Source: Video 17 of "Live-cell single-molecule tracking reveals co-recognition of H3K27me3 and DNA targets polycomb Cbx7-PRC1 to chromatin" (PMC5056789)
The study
The authors track single molecules of Cbx proteins (Cbx2/4/6/7/8, subunits of the Polycomb complex PRC1) in living mouse embryonic stem cells, to test how these proteins are targeted to chromatin and whether the histone mark H3K27me3 is needed. The mark is deposited by the complex PRC2, whose catalytic subunit is Ezh2.

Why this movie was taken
It is one of the "fractional studies", used to sort molecules by how fast they move. HaloTag-Cbx7 is stably expressed at basal level (no doxycycline) in Ezh2 knockout cells and sparsely labelled with the dye JF549; spots (shown in green) are labelled HaloTag-Cbx7 molecules. Single panel, inclined (HILO) illumination, 100x objective with 2.5x extra magnification. Images are 30 ms exposures without dark time; 500 frames, clock 0 to 14970 ms. Scale bar 2 µm. Dye photobleaching is expected during imaging.

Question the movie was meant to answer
How do individual Cbx7 molecules move in cells lacking Ezh2, and what share are stationary, slowly moving or fast?

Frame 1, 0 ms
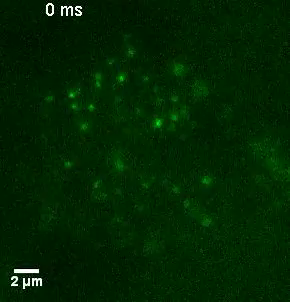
Cbx7 is a chromatin-binding subunit of canonical PRC1, which compacts chromatin and helps keep developmental genes silent in embryonic stem cells. In the classical model, PRC2 uses Ezh2 to write H3K27me3, and the Cbx chromodomain reads that mark to bring PRC1 to its targets. These cells lack Ezh2, so the movie asks how much Cbx7 can still hold chromatin when that cue is lost or greatly reduced. Related Ezh1 may leave some methylation, and Cbx7 also has contacts with nucleic acids and PRC1 partners.

At the start, some two dozen labelled HaloTag-Cbx7 molecules are visible, scattered over a region roughly 13 by 17 µm, probably one nucleus, although no marker outlines it. They are a sparse sample of the pool, so the gaps between them do not mean Cbx7 is absent. Several molecules give compact, bright spots, as expected if they moved little during the 30 ms exposure; these are candidates for chromatin-bound or slow Cbx7. Others are faint or smeared, either because they diffused during the exposure or because they lie out of focus. The haze off to one side may come from a neighbouring cell. One frame cannot separate binding from slow movement; that depends on which molecules stay in place in later frames.

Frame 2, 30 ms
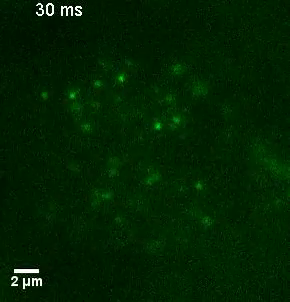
Within 30 ms, Cbx7 already shows more than one kind of mobility in these Ezh2-null cells. Some molecules hold their position to within about 0.1 µm, including two of the bright, compact spots in the upper nucleus and one near its lower edge, as expected for Cbx7 on chromatin. Others, such as the brightest central molecule and its neighbour, shift by about 0.2–0.3 µm, which fits slower diffusion or brief, repeated contacts with chromatin. One lower molecule appears to jump about 0.7 µm, if it is the same one in both frames; that implies several µm²/s, probably free Cbx7 or Cbx7 in mobile PRC1.

Several other spots fade, vanish or smear, probably by moving or leaving focus, though bleaching or blinking is possible. Two broad upper spots barely move, so defocus explains their blur better than diffusion. Holding still for one interval hints that Cbx7 can bind without Ezh2, but longer tracks are needed.

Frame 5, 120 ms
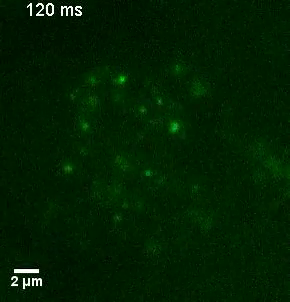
Cbx7 now shows binding-like behaviour that outlasts a single frame in these Ezh2-null cells, alongside rapid turnover of visible molecules. The bright molecule at the top of the nucleus and a faint one near the bottom stay within about 0.1–0.2 µm over 90 ms, whereas even slow free diffusion would have carried them farther, so both are probably held on chromatin. The brightest central molecule wobbles by about 0.2 µm until 90 ms, then disappears by 120 ms as its neighbour, about 1.2 µm away, brightens. Release, bleaching or a focus shift could explain the loss; a jump onto the neighbour is possible but unproven.

A faint molecule at the left edge sharpens with little sideways movement, probably by rising into focus, while others appear for only a frame or two, as expected for mobile Cbx7 crossing the thin focal layer. The two broad upper spots still hold position, supporting defocus. What anchors the stationary molecules cannot be read here: residual methylation or other contacts remain possible.

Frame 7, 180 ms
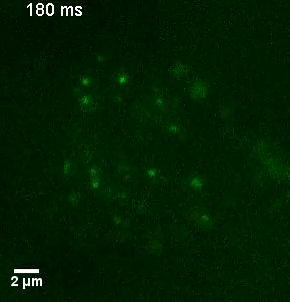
The slow and held classes of Cbx7 are now separating. The bright molecule at the top of the nucleus and the faint one near the bottom still stay within about 0.2 µm, extending their apparent hold to about 180 ms without Ezh2. Another in the upper middle keeps its place over these 60 ms.

Two molecules at the upper left shift about 0.3–0.4 µm in the last 30 ms, implying roughly 1 µm²/s, between bound and freely diffusing. The bright molecule near them stays put, so stage drift is not the cause. One at the lower right moves about 0.4 µm while brightening, then nearly stops, possibly engaging chromatin, though entry into focus could look similar.

The bright molecule right of centre dims by 150 ms without leaving its site. That fits two overlapping molecules losing one by departure or bleaching, but a focus shift is equally possible. Meanwhile, two molecules at the left vanish and a lower-left pair appears, continuing the fast exchange.

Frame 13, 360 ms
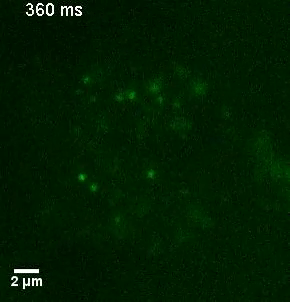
Cbx7 now shows a longer-held class without Ezh2. The central molecule keeps its place to within about 0.1 µm for the full 180 ms, as do one in the upper middle and the faint one near the bottom, which has now held since early in the movie. Even 1 µm²/s diffusion would carry a molecule nearly 1 µm in that time, so chromatin tethering is the likely explanation.

The bright top molecule is gone by 210 ms; release and bleaching remain equally possible. The lower-right molecule that had nearly stopped behaves differently: its steps grow from about 0.2–0.3 to 0.9 µm by 300 ms, then it fades. That resembles loosening and escape, unless a second molecule replaced it, so its slowing was at most a brief contact. In the upper nucleus, one molecule smears at 300 ms and then reappears compact, probably alternating between fast and slower movement.

At the lower left, a sharp molecule appears by 300 ms and stays put through 360 ms, suggesting new binding, although dye recovery could mimic it.

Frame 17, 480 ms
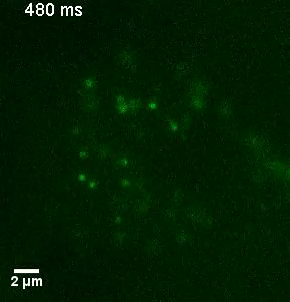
Cbx7 now appears to let go of a site without Ezh2, while other molecules stay anchored. The central molecule holds until 390 ms, smears over about 0.5 µm at 420 ms and is gone by 450 ms. Bleaching alone would remove it without a smear, so release into faster movement is more likely, though a passing molecule could add blur.

Nearby, a faint, broad signal at 390 ms becomes a compact molecule by 420 ms and holds within about 0.1 µm through 480 ms. It may have been captured on chromatin or moved into focus and slowed.

The brighter lower-left molecule remains fixed, extending its hold to about 180 ms, which strengthens the case for binding. Its neighbour shifts only about 0.2 µm, perhaps with locally mobile chromatin. The faint molecule near the bottom has now held for nearly half a second. Meanwhile, a possible 0.8 µm jump in the upper nucleus by 480 ms suggests free Cbx7, if it is one molecule.

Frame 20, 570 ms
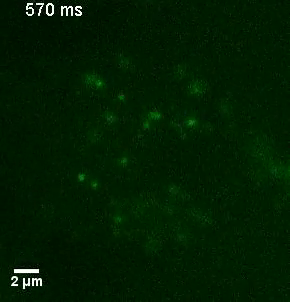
Three Cbx7 molecules stay anchored in the Ezh2-null nucleus while most of the upper pool rearranges. The brighter lower-left molecule remains within about 0.1 µm, extending its hold to about 270 ms, and the faint one near the bottom has now held for almost 0.6 s. A third, just below the centre, also keeps its place. The brighter one's lower-left neighbour creeps only about 0.2 µm, still consistent with chromatin motion.

In the upper middle, a compact molecule shifts about 0.2 µm by 510 ms, blurs at 540 ms, and is succeeded by two signals about 1 µm apart. Loosening into faster movement is likely, but a second molecule may have joined it. To its left, a smeared signal settles after 510 ms and sharpens while staying nearly still, suggesting slowing or brief capture.

The molecule right of centre holds until 510 ms and is gone by 540 ms. A compact one appears more than 1 µm away at 570 ms; whether it is the same molecule released and recaptured, or another arriving, cannot be resolved.

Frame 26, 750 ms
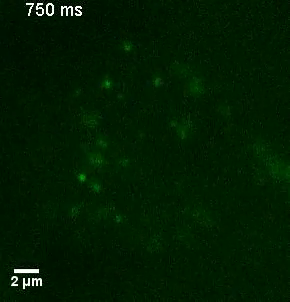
Anchored Cbx7 now coexists with clearly fast Cbx7 in the same part of the Ezh2-null nucleus. The brighter lower-left molecule stays within about 0.1 µm, extending its hold to about 450 ms, and the faint one near the bottom has held for about 750 ms. The molecule just below the centre and a dim one in the upper nucleus also keep their sites. The lower-left neighbour smears at 660 ms, then returns about 0.2 µm from its earlier site, as if loosely held.

Beside the anchored molecule below the centre, a streak about 1.5 µm long at 630 ms probably records Cbx7 diffusing within one exposure; the anchored molecule does not move. A signal at the nuclear top shifts roughly 0.5–1 µm per frame, again several µm²/s if it is one molecule.

The central pair is gone by 630 ms. A later spot there holds briefly, then vanishes at 750 ms as another appears about 2.7 µm away, too far for a likely single jump. Release, bleaching or focus loss could explain these losses.

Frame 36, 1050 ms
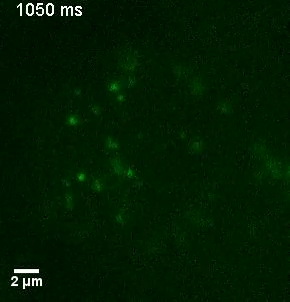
A held and a slowly moving Cbx7 molecule now sit about 1 µm or less apart, so their different mobility cannot come from drift of the nucleus or of shared chromatin. In the upper middle, one molecule stays within about 0.1–0.2 µm for 300 ms without Ezh2; its site has been occupied in nearly every frame since the movie began. Its brighter neighbour wanders, pausing between shifts of up to about 0.7 µm, probably through brief, repeated contacts.

The lower-left molecule has now held for about 750 ms, the faint bottom one for just over 1 s, and a dim one at the upper left throughout this interval. A dim right-of-centre molecule also keeps its place. The one just below the centre fades in place and is lost by 810 ms, after about 0.4 s. A different molecule settles about 1 µm from that site by 1020 ms, so this is a fresh arrival rather than the same hold.

At the lower right, a molecule appears by 810 ms, takes steps of about 0.5–1.2 µm, and is gone by 1050 ms, as expected for Cbx7 diffusing at a few µm²/s. The nuclear-top molecule holds until 840 ms and is lost by 900 ms, by release, bleaching or defocus.

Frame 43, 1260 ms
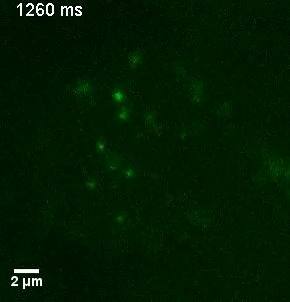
One of the longest-held Cbx7 molecules is lost in this interval, while others remain anchored without Ezh2. The lower-left resident keeps its site through 1200 ms, about 0.9 s in all, then is absent by 1230 ms without a visible smear; bleaching or rapid release would both fit. Its neighbour was already visible separately, so this was not a shift onto that position. The faint bottom molecule has now held for about 1.26 s. The recent arrival below the centre stays within about 0.1 µm throughout, so Cbx7 captured about a quarter of a second ago remains bound.

In the upper nucleus, the wandering and held molecules give way by 1200 ms to one bright signal near the held molecule's site, which then stays still. The wanderer may have been captured close by, or it may have left.

Left of centre, a streak more than 1 µm long at 1230 ms is followed by a compact molecule near one end, suggesting fast diffusion slowing or being captured; one frame cannot establish binding.

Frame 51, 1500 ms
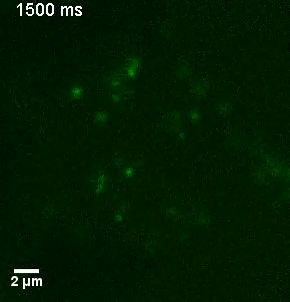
Cbx7 still divides into held and mobile molecules without Ezh2. The one near the bottom has now held for about 1.5 s, and the one below the centre again stays within about 0.1 µm, as does a faint one right of centre, in place since about 0.7 s. At the upper left, the site of the dim resident brightens two- to threefold by 1350 ms without moving and stays bright through 1500 ms. A diffuse signal lay beside it just before, so a second molecule may have been captured there; the resident rising into focus would look the same. Right of centre another signal settles for about 150 ms, probably a short capture. A second molecule, about 1 µm from it, is visible at 1380–1410 ms and gone by 1470 ms.

The possible capture left of centre was at most fleeting, since that molecule is missing by 1290 ms. The bright upper-nuclear site blurs and dims amid changing neighbours, so its occupant cannot be followed securely. At the lower left, the loosely held neighbour's signal becomes diffuse, and a streak over 1 µm long lies nearby at 1500 ms, suggesting release or a passing fast molecule.

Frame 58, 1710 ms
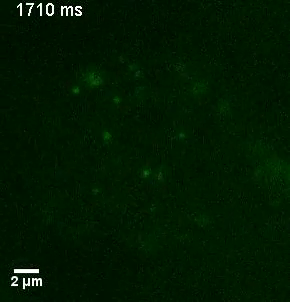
Two held Cbx7 molecules are lost in these Ezh2-null cells. The faint bottom one keeps its site through 1620 ms, about 1.6 s in all, and is absent by 1650 ms. The one below the centre holds through 1650 ms, about 0.65 s since it arrived, dims at 1680 ms and is gone by 1710 ms. Its apparent successor, over 1 µm away, was already visible at 1650 ms, so this is not a jump. Release and bleaching both remain possible, so these durations are minimum binding times.

Others stay held: those right of centre and in the upper middle keep within about 0.2 µm, as does the upper-left one, despite a brief second signal beside it. Less than 1 µm from the right-of-centre resident, another molecule pauses at 1620–1650 ms, smears and disappears, probably a brief contact followed by release.

At the lower left, the streak gives way to a spot that stays nearly still from 1560 ms, favouring slowing or recapture over complete escape, though identity is uncertain.

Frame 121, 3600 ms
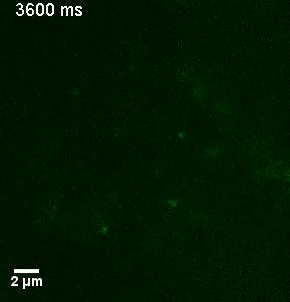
Stably held Cbx7 now outlasts most of the visible mobile pool in these Ezh2-null cells. The resident right of centre is present in consecutive frames, within about 0.1 µm, bringing its hold to about 2.9 s. The upper-left one keeps its site for this whole 1.9 s, about 3 s in all. With no gap longer than a few frames, tethering to chromatin is more likely than repeated refilling of the same sites.

The upper-middle site stays occupied until about 3.1 s, then is lost. Its occupant has crept about 0.4–0.5 µm since the start, more than the other residents, so either its chromatin is mobile or more than one molecule has used the site. Near the upper-left resident, another molecule holds from about 2.6 to 3.3 s.

Other Cbx7 slows only briefly. Near the centre, one moves over 1 µm from 2160 ms, holds within about 0.1 µm from 2250 to 2460 ms, loosens and is gone by 2640 ms. Toward the bottom, one is followed from 3210 ms as it wanders within about 0.5 µm through 3600 ms, which fits loose or repeated contacts better than firm binding.

Fewer molecules remain visible overall, probably largely through bleaching, so this decline does not measure unbinding.

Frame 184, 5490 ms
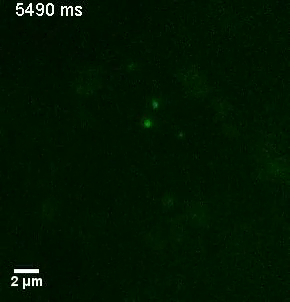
Two Cbx7 molecules probably remain anchored through this whole interval in the Ezh2-null nucleus. The resident right of centre stays within about 0.1 µm in nearly every frame, extending its hold to about 4.8 s. A dimmer upper-nuclear site is also occupied in most frames, as it has been since about 1 s, although a bright passing signal can mask it, as at 4860 ms. The upper-left resident varies in brightness without moving, probably through small focus changes, and is lost after 4110 ms within one 30 ms step, about 3.5 s in all; bleaching or release would both fit.

Shorter visits surround these sites. The arrival toward the bottom keeps wandering within about 1 µm and is lost after 3900 ms. Upper-nuclear Cbx7 holds one further site from about 4650 to 4890 ms, about a quarter of a second, while a brighter molecule moves past beside it.

Near the centre, a molecule that is broad at about 5130–5160 ms moves on, and by 5490 ms two compact molecules lie about 1.7 µm apart, perhaps including one that slowed or entered focus. Such arrivals show that unbleached Cbx7 still reaches the focal layer.

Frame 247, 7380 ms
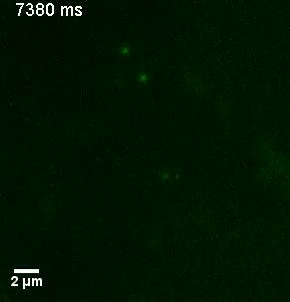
Two of the longest-held Cbx7 molecules are lost, while others settle elsewhere in the Ezh2-null nucleus. The right-of-centre resident keeps its site through 6060 ms, about 5.3 s in all, and is absent one frame later. The dim upper-nuclear site is occupied until 6750 ms, about 5.8 s since it first filled, and is also empty one frame later. Each disappears without a smear, as one dye bleaching would, though release followed by fast diffusion could look the same; both holds are minima.

One of the central pair is still there and can be followed for about 1.2 s. It lingers within a few tenths of a µm, then moves about 2 µm toward the upper left before it is lost near 6.7 s. Its frame-to-frame steps give roughly 0.7 µm²/s, between bound and freely diffusing, so it probably makes repeated weak contacts.

In the lower nucleus, a faint molecule appears by 6180 ms and holds within about 0.1 µm in every frame through 7380 ms, about 1.2 s; a second lies 1 µm away at the end. At the nuclear top, another appears by 6750 ms and holds for 0.6 s so far. Binding therefore apparently still begins late in the movie. Below this top resident, another upper molecule wanders from about 6900 ms without settling.

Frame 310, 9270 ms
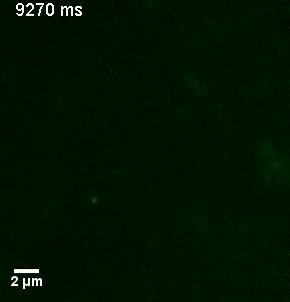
Cbx7 again shows both held and wandering behaviour without Ezh2, and a new long stay begins even this late. The nuclear-top molecule keeps its site within about 0.1 µm in every frame through 8850 ms, about 2.1 s in all, and is gone one frame later. A lower-left molecule stays sharp then, so a focus shift of the whole nucleus is unlikely; release or bleaching remains possible. That lower-left molecule is absent at 8280 ms, appears at full brightness at 8310 ms and stays still through 9270 ms. Such an abrupt arrival suggests capture on chromatin within one frame, or a dye recovering from a dark state.

The second upper molecule never anchors for long. From 7380 ms to about 8400 ms it can be followed almost frame by frame as it wanders with steps mostly of 0.2–0.6 µm and crosses more than 2 µm, giving about 1.4 µm²/s. It then lingers near one place, with gaps, until about 8.75 s and probably moves another 1.5 µm before it is lost. Slow diffusion slowed by repeated weak chromatin contacts would explain this.

The lower resident is lost after 7410 ms, ending that hold at about 1.25 s. Other faint arrivals do not stay.

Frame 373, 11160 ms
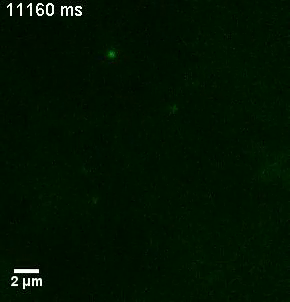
One Cbx7 molecule remains anchored without Ezh2 while the rest of the visible pool keeps moving. The lower-left resident is present in every frame, within about 0.1–0.2 µm, bringing its hold to about 2.8 s. It dims and blurs around 10530 ms, then resharpens in place, so a focus change is likelier than release.

Upper-nuclear Cbx7 is more mobile. A bright molecule moves about 0.7 µm at 9570 ms and stays within about 0.3 µm until 9630 ms, then is gone by 9660 ms. At the nuclear top another stays within about 0.3 µm from 9810 to 9960 ms, probably a brief contact. From 10410 ms a molecule right of the nuclear midline can be followed for about 0.75 s. It wanders 0.3–0.9 µm per frame yet stays fairly compact, at about 2 µm²/s, so it is diffusing slowly rather than alternating between fixed sites and long jumps.

Toward the upper left, a second molecule wanders from 10740 ms with steps up to about 0.8 µm and is moving less by 11160 ms, perhaps beginning to bind.

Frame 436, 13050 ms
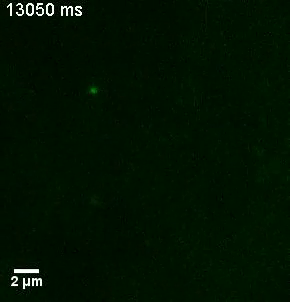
Anchored Cbx7 has now outlasted all the other visible molecules in this Ezh2-null nucleus. The lower-left resident is faint but remains within about 0.1–0.2 µm of its site in essentially every frame, so its hold is about 4.7 s. That makes tethering to chromatin much simpler than repeated replacement at one site.

Other Cbx7 makes shorter stays. The upper-left molecule keeps within about 0.2–0.3 µm from about 11.2 s until 11550 ms and is gone one frame later, a hold of about 0.4 s that ended by bleaching or release. Beside it, a second molecule is visible at 11430–11520 ms but moves about 0.6–0.8 µm per frame, so it is passing rather than bound. At the lower nuclear edge another appears by 11730 ms, drifts about 0.8 µm and is lost after 11910 ms. On the right of the upper nucleus, one stays within about 0.3 µm from 12570 to 12750 ms, then leaves.

From 12870 ms a molecule on the left wanders within an area less than 1 µm across through 13050 ms. It lies almost 8 µm from the previous one, too far to be the same molecule.

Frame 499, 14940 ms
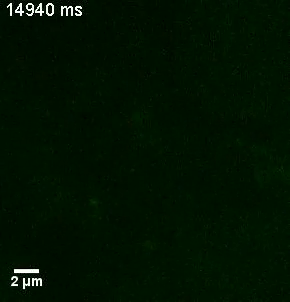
One Cbx7 molecule stays anchored until almost the end of the movie in this Ezh2-null nucleus. The lower-left resident is at its site in every frame, within about 0.1–0.2 µm, bringing its hold to about 6.6 s; it is still visible, so this is a minimum. Its binding therefore does not need Ezh2, though residual methylation from Ezh1 or other chromatin contacts could anchor it.

The molecule wandering on the left at 13050 ms continues until about 13560 ms. It makes steps of about 0.4 µm yet stays within roughly 0.8 µm, and its spread stops growing after about 0.1 s, which suggests confinement by local chromatin or repeated rebinding. At 13590–13620 ms a dimmer compact molecule appears about 0.8 µm away and then holds within about 0.1 µm until 14040 ms. This could be the wanderer captured at last, but the drop in brightness allows a different molecule. Meanwhile one or two others diffuse through the nuclear midline between about 13.1 and 13.8 s without anchoring.

In the lower nucleus, a very faint, broad signal near the lower edge persists from about 14.3 s, too dim to establish binding. Stationary, slow and fast behaviours all occur in this movie, but shares require pooled tracks from many cells.

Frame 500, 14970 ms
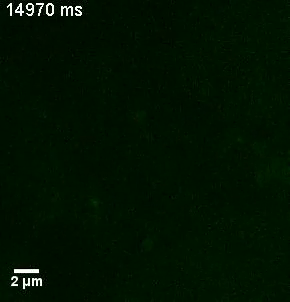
Cbx7 does not visibly change its behaviour over this last 30 ms in the Ezh2-null nucleus. The lower-left resident is still there, within about 0.1 µm of its site, so the movie ends before its release or bleaching, and its hold of nearly 6.7 s is a minimum. Its unbroken presence favours one tethered molecule. It dimmed gradually and partly recovered, as a molecule drifting slightly in focus would; a single dye bleaching would vanish in one step.

The very faint lower-nuclear signal stays near its site, but it is broad and dim, as expected for a defocused molecule, so slow movement cannot be separated from binding. A faint compact signal toward the right has stayed within a few tenths of a µm for about 0.4 s, but lies near or beyond the nuclear edge and is too dim to classify. So few labelled molecules remain, probably mainly through bleaching, that these last frames say little about the shares of bound and mobile Cbx7.

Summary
Cbx7 carries canonical PRC1 to chromatin, where it helps keep developmental genes silent. In the classical model it reads H3K27me3, which these Ezh2-null cells should largely lack. Cbx7 nevertheless behaved in several ways. At the start, about two dozen labelled molecules were visible in the probable nucleus; within 30 ms some stayed in place while others shifted or jumped. By 480 ms, one central molecule had held, smeared and disappeared, probably by release. At 630 ms, fast Cbx7 left a long streak beside an anchored molecule. Followed frame by frame, held molecules lasted about 0.4–2 s in several places, about 3.5 s at the upper left, 5.3 s right of centre, and from 8310 ms to the end, nearly 6.7 s, at the lower left. Others wandered for about a second at roughly 0.7–2 µm²/s. New holds began late, so Cbx7 was probably still being captured. Few molecules were visible by 7380 ms and even fewer at 14970 ms, probably mainly through bleaching; this decline does not measure unbinding.

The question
This movie answers the question partly. It shows that individual Cbx7 molecules can be stationary without Ezh2, some for seconds in consecutive frames. Slow movement appears at 180 ms and 750–1050 ms, and clearest in the wanderers near 5.5–6.7, 7.2–8.4 and 10.4–11.2 s. Streaks at 630 and 1230 ms and steps of 0.5–1.2 µm from 810 ms indicate fast Cbx7. The shares cannot be given: fast molecules blur and leave focus, bleaching shortens tracks, and one nucleus offers too few. As a rough comparison of single companion movies over the first 1.8 s, 24% of detected spots here stayed within 0.2 µm for the next 120 ms, against 59% for Cbx7 in wild-type cells, 67% for H2A and 19% in Eed knockout cells. That fits fewer bound molecules without PRC2, but these are not molecule shares, labelling differs, and the movie with Ezh2 restored reached only 31%. Residual methylation could still contribute: in other Ezh2-null ES cells, Ezh1 keeps H3K27me3 at over 70% of its sites although bulk levels collapse (PMC6459869).

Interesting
First, Cbx7 holds range from under 0.2 s to over 6 s, which could reflect brief sampling contacts and stable anchoring. In other ES cells, removing PRC2 lowered how often canonical PRC1 binds but not how stably (PMC7873255), so long holds here would fit. I am moderately confident in the range, not in two classes. Time-lapse imaging with dark intervals, bleaching correction and chromodomain or nucleic-acid-binding mutants, plus Eed knockout to remove residual methylation, could separate the contacts.

Second, some Cbx7 wanders for about a second without anchoring, and one near 12.9–13.6 s stayed within about 0.8 µm. Repeated weak contacts or local confinement could aid target search. Confidence is moderate for slow movement and low for confinement, which rests on one track. Sparser labelling, stroboscopic illumination and analysis of turning angles would test it.

Third, a dim upper-nuclear site is occupied in most frames from about 0.9 to 6.75 s, then empties within one 30 ms step. That favours one long-held molecule whose dye bleached over a Polycomb-rich patch that recaptures Cbx7, though overlapping visitors keep confidence low. Dense labelling of Cbx7 or Ring1b in a second channel, with long mapping of binding positions, would show whether arrivals cluster there.

